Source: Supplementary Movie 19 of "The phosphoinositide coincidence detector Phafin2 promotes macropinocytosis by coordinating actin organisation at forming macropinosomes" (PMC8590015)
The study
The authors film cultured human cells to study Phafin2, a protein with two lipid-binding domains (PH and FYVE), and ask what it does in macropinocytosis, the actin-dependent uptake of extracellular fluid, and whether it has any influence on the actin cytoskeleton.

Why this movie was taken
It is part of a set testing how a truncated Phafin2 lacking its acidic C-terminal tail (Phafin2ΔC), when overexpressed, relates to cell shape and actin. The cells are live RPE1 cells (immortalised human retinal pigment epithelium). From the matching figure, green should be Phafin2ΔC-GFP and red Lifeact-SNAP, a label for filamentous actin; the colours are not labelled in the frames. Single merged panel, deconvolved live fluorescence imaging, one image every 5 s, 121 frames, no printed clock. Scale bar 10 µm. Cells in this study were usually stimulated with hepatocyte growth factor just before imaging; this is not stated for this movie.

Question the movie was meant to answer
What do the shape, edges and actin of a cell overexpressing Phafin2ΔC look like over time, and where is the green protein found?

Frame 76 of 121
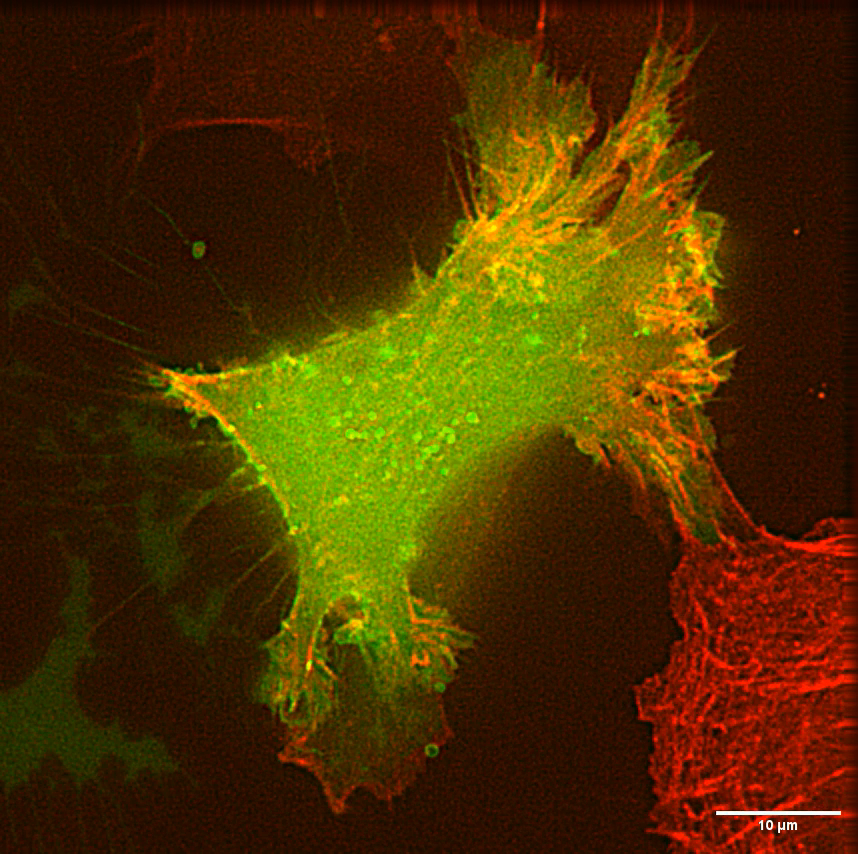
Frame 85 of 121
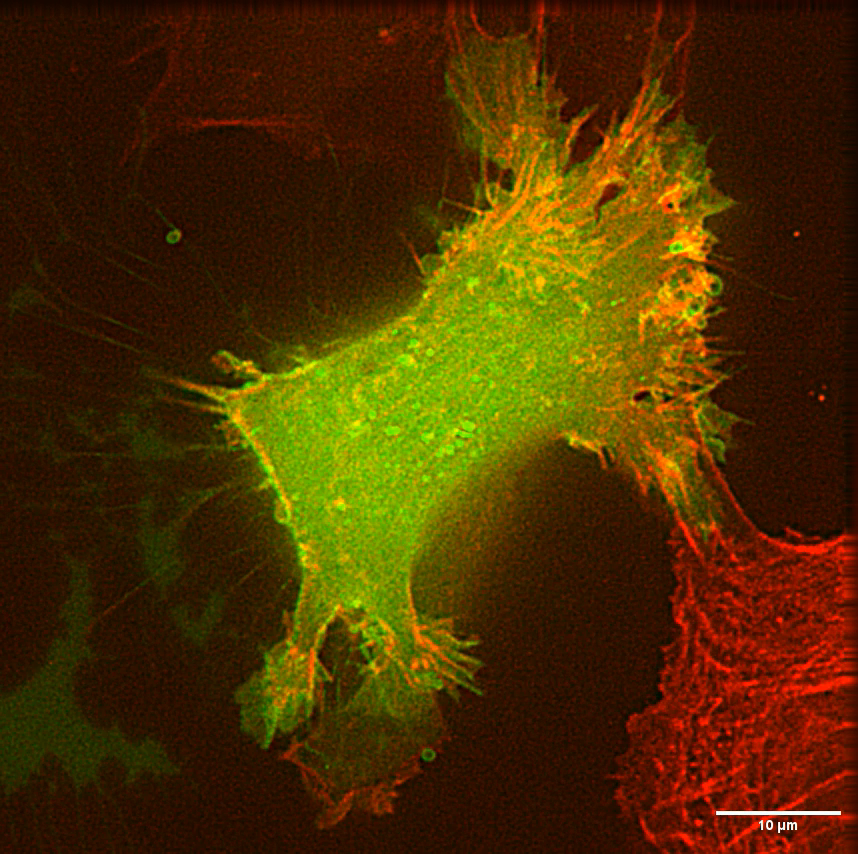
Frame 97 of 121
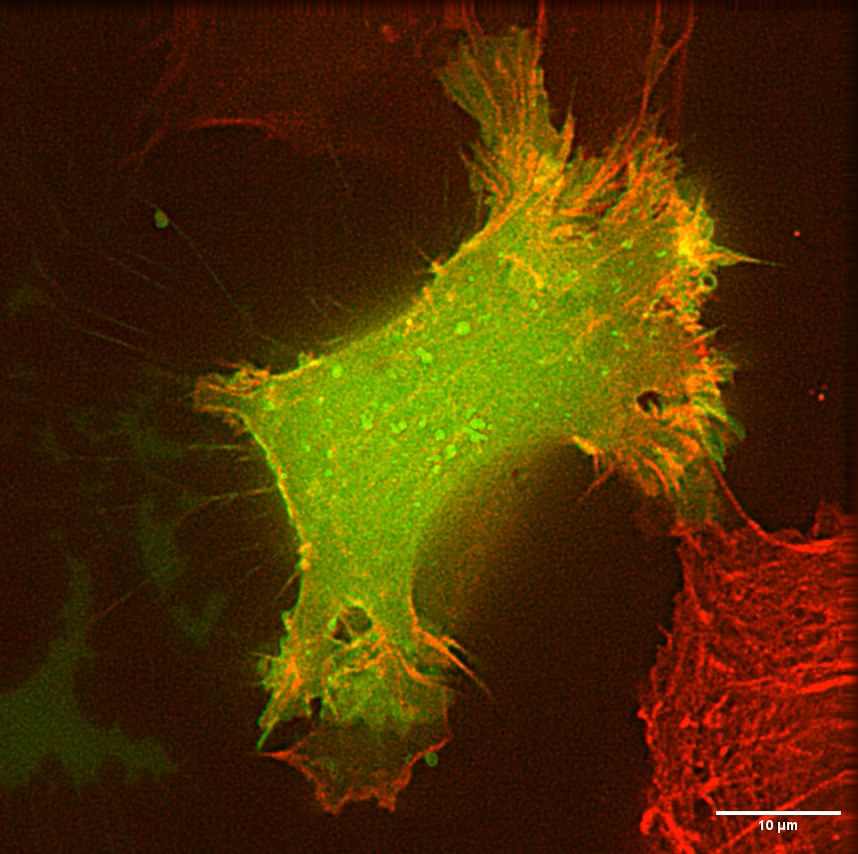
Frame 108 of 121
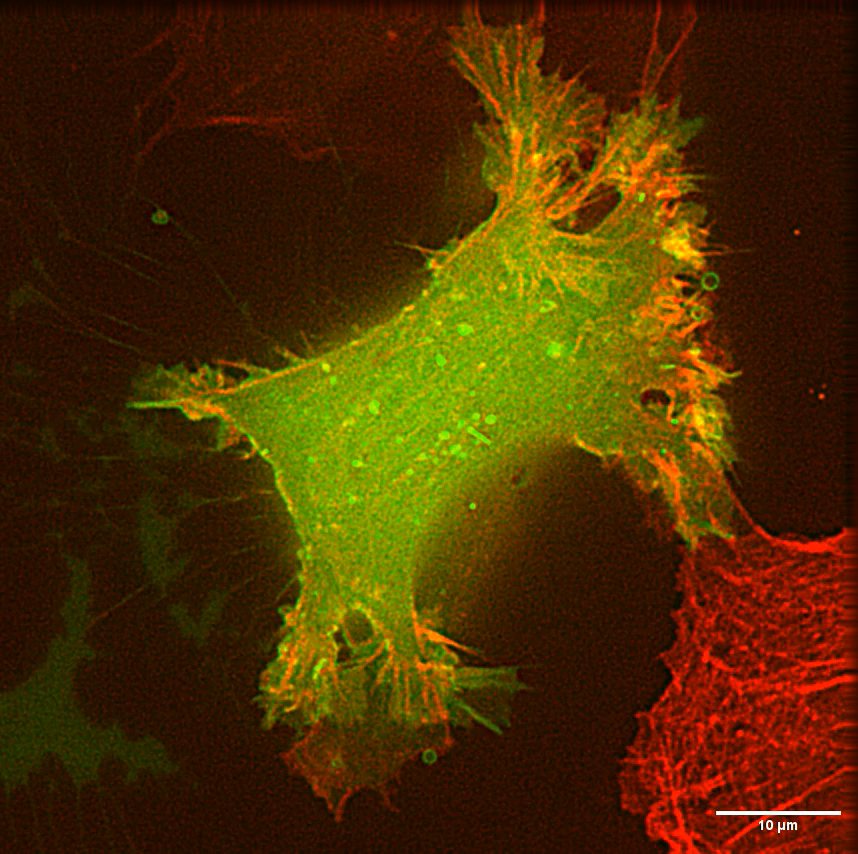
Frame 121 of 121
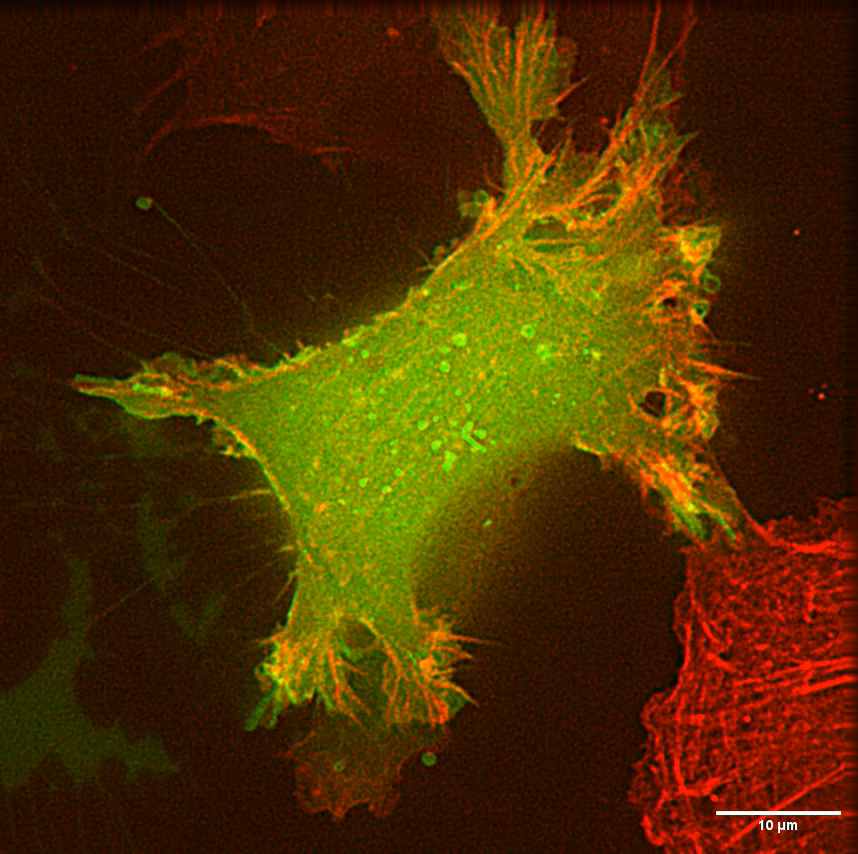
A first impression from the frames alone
A long-lived straight Phafin2ΔC rod with vesicles clustered at its ends and sides. Frames show: a straight Lifeact-poor rod lengthens from about 1 to 2 µm, persists for about 3 min with little rotation, and keeps vesicles against it. Known: full-length Phafin2 has been linked to recycling tubules on macropinosomes. Inference: removing the acidic tail may stabilise a tubule that would normally undergo fission, or may tether flattened vesicles to each other. A rigid rod that lasts minutes is unusual for a recycling tubule.

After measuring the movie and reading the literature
One lasting straight rod among labelled endosomes
In the one cell examined that carried a tail-less Phafin2, a single straight rod of the protein, about 2 µm long, appeared among vesicles already there and lasted at least 3.5 minutes; what it is, and whether the missing tail matters, remains untested.

What was seen is one rod, in one cell, in one movie. The tests that would say what it is, namely markers for tubules, cilia and surface membrane, a z-stack and a matched full-length control, were not part of this experiment and cannot be done from its frames.

The rod itself is real. From about frame 78 to the end, a straight, narrow, green line sits in the cell body near the deep concave edge, and can be followed by eye in every frame and by fitting. It lasts at least 44 frames, about 215 s. Its visible length goes from about 1.3 to 2.2 µm, almost all within the first minute, then stays level. It turns by roughly 23 degrees. Lifeact is not enriched on it (ratio 0.96).

The vesicle claim does not hold up. The crowd of labelled vesicles was there before the rod (about 10 within 4 µm in frames 40-77, 10-11 afterwards). A neighbour lies close to the rod in 70% of frames, against 51% for rods placed at random in the same crowd and 76% for rods of random direction at the same spot. Tethering is not shown.

My leading reading, an inference at about 40%, is an elongated endosome or tubule. Phafin2 is known to recruit JIP4 to macropinosome tubules, but those are described as dynamic and actin-bearing, and this rod is neither. A surface-membrane fold is close behind: the construct labels the surface, similar bars lie near this cell's edge, and Supplementary Fig. S6a shows straight and branched lines of the same construct after latrunculin A. A third option the first reader did not raise is a primary cilium, whose membrane carries PI4P in these cells. A cilium tilting into focus would lengthen quickly, turn and then stay constant, but no marker tests it.

The role of the missing tail is untested. No lasting interior rod was found in 0 of 5 other movies, including 0 of 1 cell in the other Phafin2ΔC movie opened, viewed in 41 image frames at low resolution. Normal Phafin2 shows short-lived elongated structures in Movies 3 and 8, so elongated labelling is not peculiar to the truncated protein.

The source paper does not mention the rod in the passages and captions checked, and the figures of this construct that I viewed (Figs 4k,l, 7e,f and S6a) do not show it. I rate it a small, unexplained single case of low interest.

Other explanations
Plasma-membrane fold, ridge, invagination or trapped filopodium (about 27%). FOR: Phafin2ΔC labels plasma membrane; similar straight bars lie near the edge of this cell (main frames 61-70) and in Movie 3; Supplementary Fig. S6a shows straight and branched Phafin2ΔC lines over the cell body after latrunculin A, so elongated labelled membrane without intact actin does form with this construct. AGAINST: this cell was not treated with the drug; the rod sits among endosomes; edge bars change faster. Primary cilium coming into focus (about 20%). FOR: PI4P is on the ciliary membrane in RPE1 cells and Phafin2 recruitment needs PtdIns4P with PtdIns3P; straight, stable length after a quick apparent lengthening with rotation. AGAINST: no cilium or centrosome marker; starvation not stated; ciliary PtdIns3P unknown; no clear persistent rod before frame 78. Protein aggregate or fibre (about 7%): rigidity fits, nothing tests it. A row of vesicles or imaging artefact (about 6%): a splice or compression event is unlikely because the rod moves and turns over 44 frames, but fused spots are possible early.

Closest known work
Nearest opened: PMC8325962 (passages read). Same: RPE1 cells and Phafin2-linked tubules on macropinosomes. Differs: full-length protein, dynamic tubules, F-actin reported on the tubulating domains. What is left as new is only one straight rod lasting at least 215 s with the truncated protein. PMC11033345 (passages read): a PI4P probe labels the primary cilium in RPE1 cells; different probe, with a confirmed cilium. Not opened, seen only as search results: PMC9324892 (the polyD tail autoinhibits PH binding) and PMC6699714 (live imaging of cilium loss). One search for Phafin2 and cilia returned no paper linking them.

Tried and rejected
Specific vesicle gathering: within the range of placement controls, and the cluster predates the rod. Steady growth over minutes: no, lengthening ends within about a minute. Actin bundle: no Lifeact enrichment. Repeats: none clear in Movies 8, 20 or 21. Discarded as invalid: the first contact test and a detector run with no output. Intensity along the rod was not interpreted because it looks clipped.

